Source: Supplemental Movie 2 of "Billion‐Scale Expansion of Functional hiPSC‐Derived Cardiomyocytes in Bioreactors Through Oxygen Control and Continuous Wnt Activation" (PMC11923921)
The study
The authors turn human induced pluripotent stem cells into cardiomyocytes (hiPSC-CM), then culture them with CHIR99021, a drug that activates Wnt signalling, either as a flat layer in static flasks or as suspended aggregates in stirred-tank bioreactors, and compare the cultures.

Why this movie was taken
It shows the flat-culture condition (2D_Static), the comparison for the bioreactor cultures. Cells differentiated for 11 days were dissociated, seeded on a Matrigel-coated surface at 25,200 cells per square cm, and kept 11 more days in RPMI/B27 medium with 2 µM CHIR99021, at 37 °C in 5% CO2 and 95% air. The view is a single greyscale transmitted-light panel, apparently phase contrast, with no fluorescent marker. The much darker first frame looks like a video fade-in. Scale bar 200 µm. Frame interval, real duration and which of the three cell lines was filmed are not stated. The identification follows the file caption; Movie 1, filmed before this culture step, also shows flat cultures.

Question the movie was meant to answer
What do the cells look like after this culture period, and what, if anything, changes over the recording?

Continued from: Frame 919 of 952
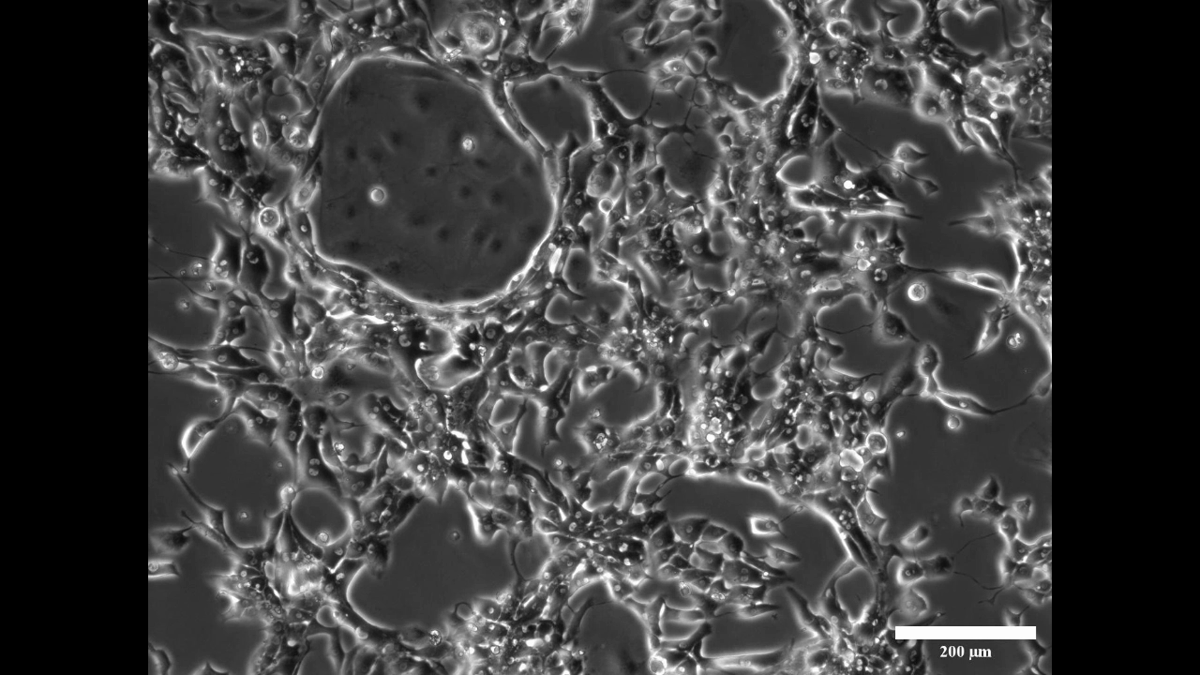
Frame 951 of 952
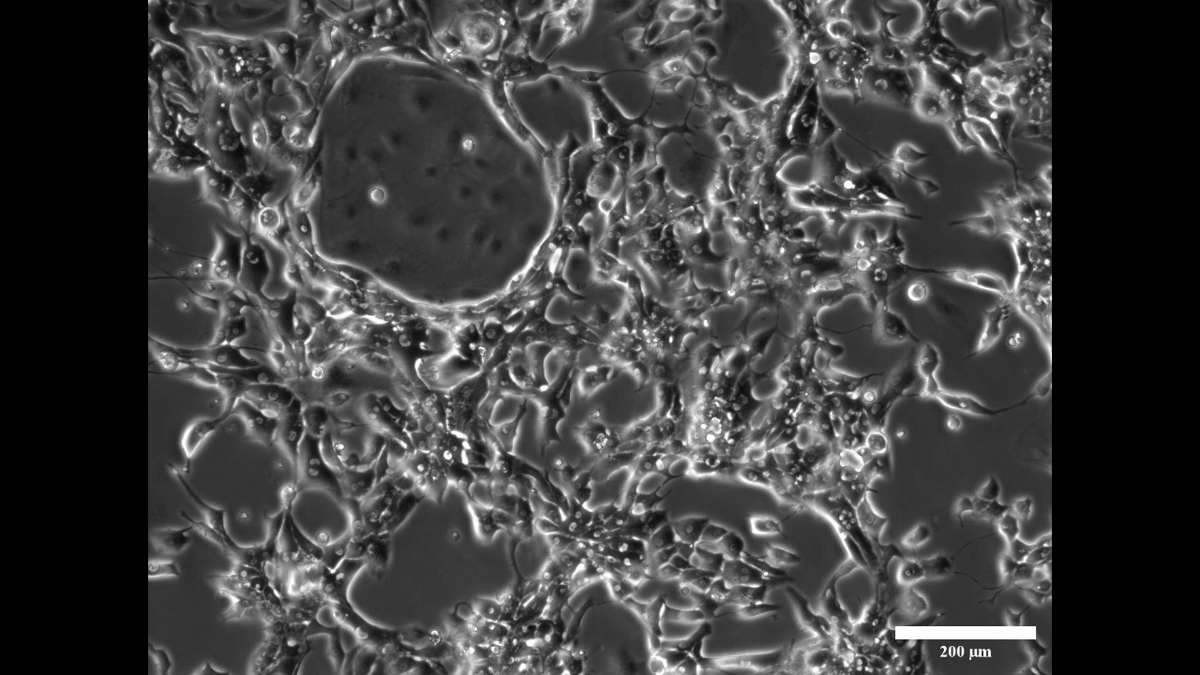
The culture makes its last visible beat at about frame 923 and relaxes before the recording ends. The cells around the central opening, the mound and the rim of the large space all move and return once more.

The movie shows a patchy, anchored network of spread and elongated cells, dense nodes and open spaces that contracts about 25 times as a coordinated whole. The beats stay steady in size and spacing, about 37 frames, and move the tissue by about 1.5 µm at most. Steady tension and adhesion to Matrigel probably hold the form between beats. The isolated cells beside the network hardly move.

The rhythm makes it very likely that the contracting nodes contain functional cardiomyocytes, although cells that are merely pulled along could be something else. Troponin staining with calcium imaging would separate the two, and a cell-cycle marker would be needed to judge growth under Wnt activation.

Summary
The whole flat culture beats rhythmically and nearly in step. About 25 contractions recur every 37 frames or so, from about frame 37 to 923, in the strands around the large space, the crowded nodes, the mound beside the central opening and the angular cells at the lower opening. Each rises within one or two camera steps and relaxes over some 20 frames. Movements are small, mostly below 1 µm and about 1.5 µm at the rim of the large space, so single frames look frozen. Cells in neighbouring patches move in different directions, often toward a dense node, while the bodies inside the large space hardly move; a shifting dish or focus drift can't explain that. A pacemaker rhythm with calcium release and sarcomere shortening probably drives the beat, shared through gap junctions. At 25–30 frames per second, if playback is real time, the rate is about 40–50 beats per minute, within the range reported for single cells of this kind (PMC3984432).

The network keeps its form between beats, held by Matrigel adhesion and steady tension.

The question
The movie answers it partly. After this culture period the cells form a patchy network of spread and elongated cells, crowded nodes and thin processes around open spaces, with little lasting change during the recording. What changes is the coordinated beat, steady in spacing and size. Roughly a third of the cell-covered area moves by more than 0.2 µm per beat, but some of that is passive pulling, so it isn't the fraction of cardiomyocytes. Isolated cells, such as the diamond-shaped cell and the small group at the sparse edge, hardly move. Beating makes functional cardiomyocytes very likely in the nodes. Division, sarcomere maturity and the effect of CHIR99021 aren't tested, as no untreated culture of the same age is shown.

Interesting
Contraction lasts about twice as long at the rim of the large space as in the angular cells, and the clusters beyond the central opening start slightly earlier, by less than one camera step. The first difference is measured reliably; its cause is open. Different calcium removal or action potentials could explain it, as could strong cells stretching weak ones on a stiff surface (PMC9299844). The lead could mean that excitation starts there. Faster calcium or voltage imaging, connexin-43 and troponin staining would separate these.

The large opening keeps a smooth rim lined by elongated cells, with diffuse dark patches inside. The side next to the crowded tissue is pulled inward with each beat, while the rest moves much less. The rim may also carry non-muscle myosin tension, and the patches may be very flat cells; both are guesses. Laser cutting, blebbistatin and membrane or nuclear staining would test them.

A small rounded body near the central opening shifts about 40 µm toward the mound over the recording, and another beside the large space moves the same way more slowly. At real-time playback, 1–1.5 µm per second is too fast for ordinary crawling, so loose cells or debris carried by slow flow of the medium are likely. A viability dye and tracking over a longer film would test this.

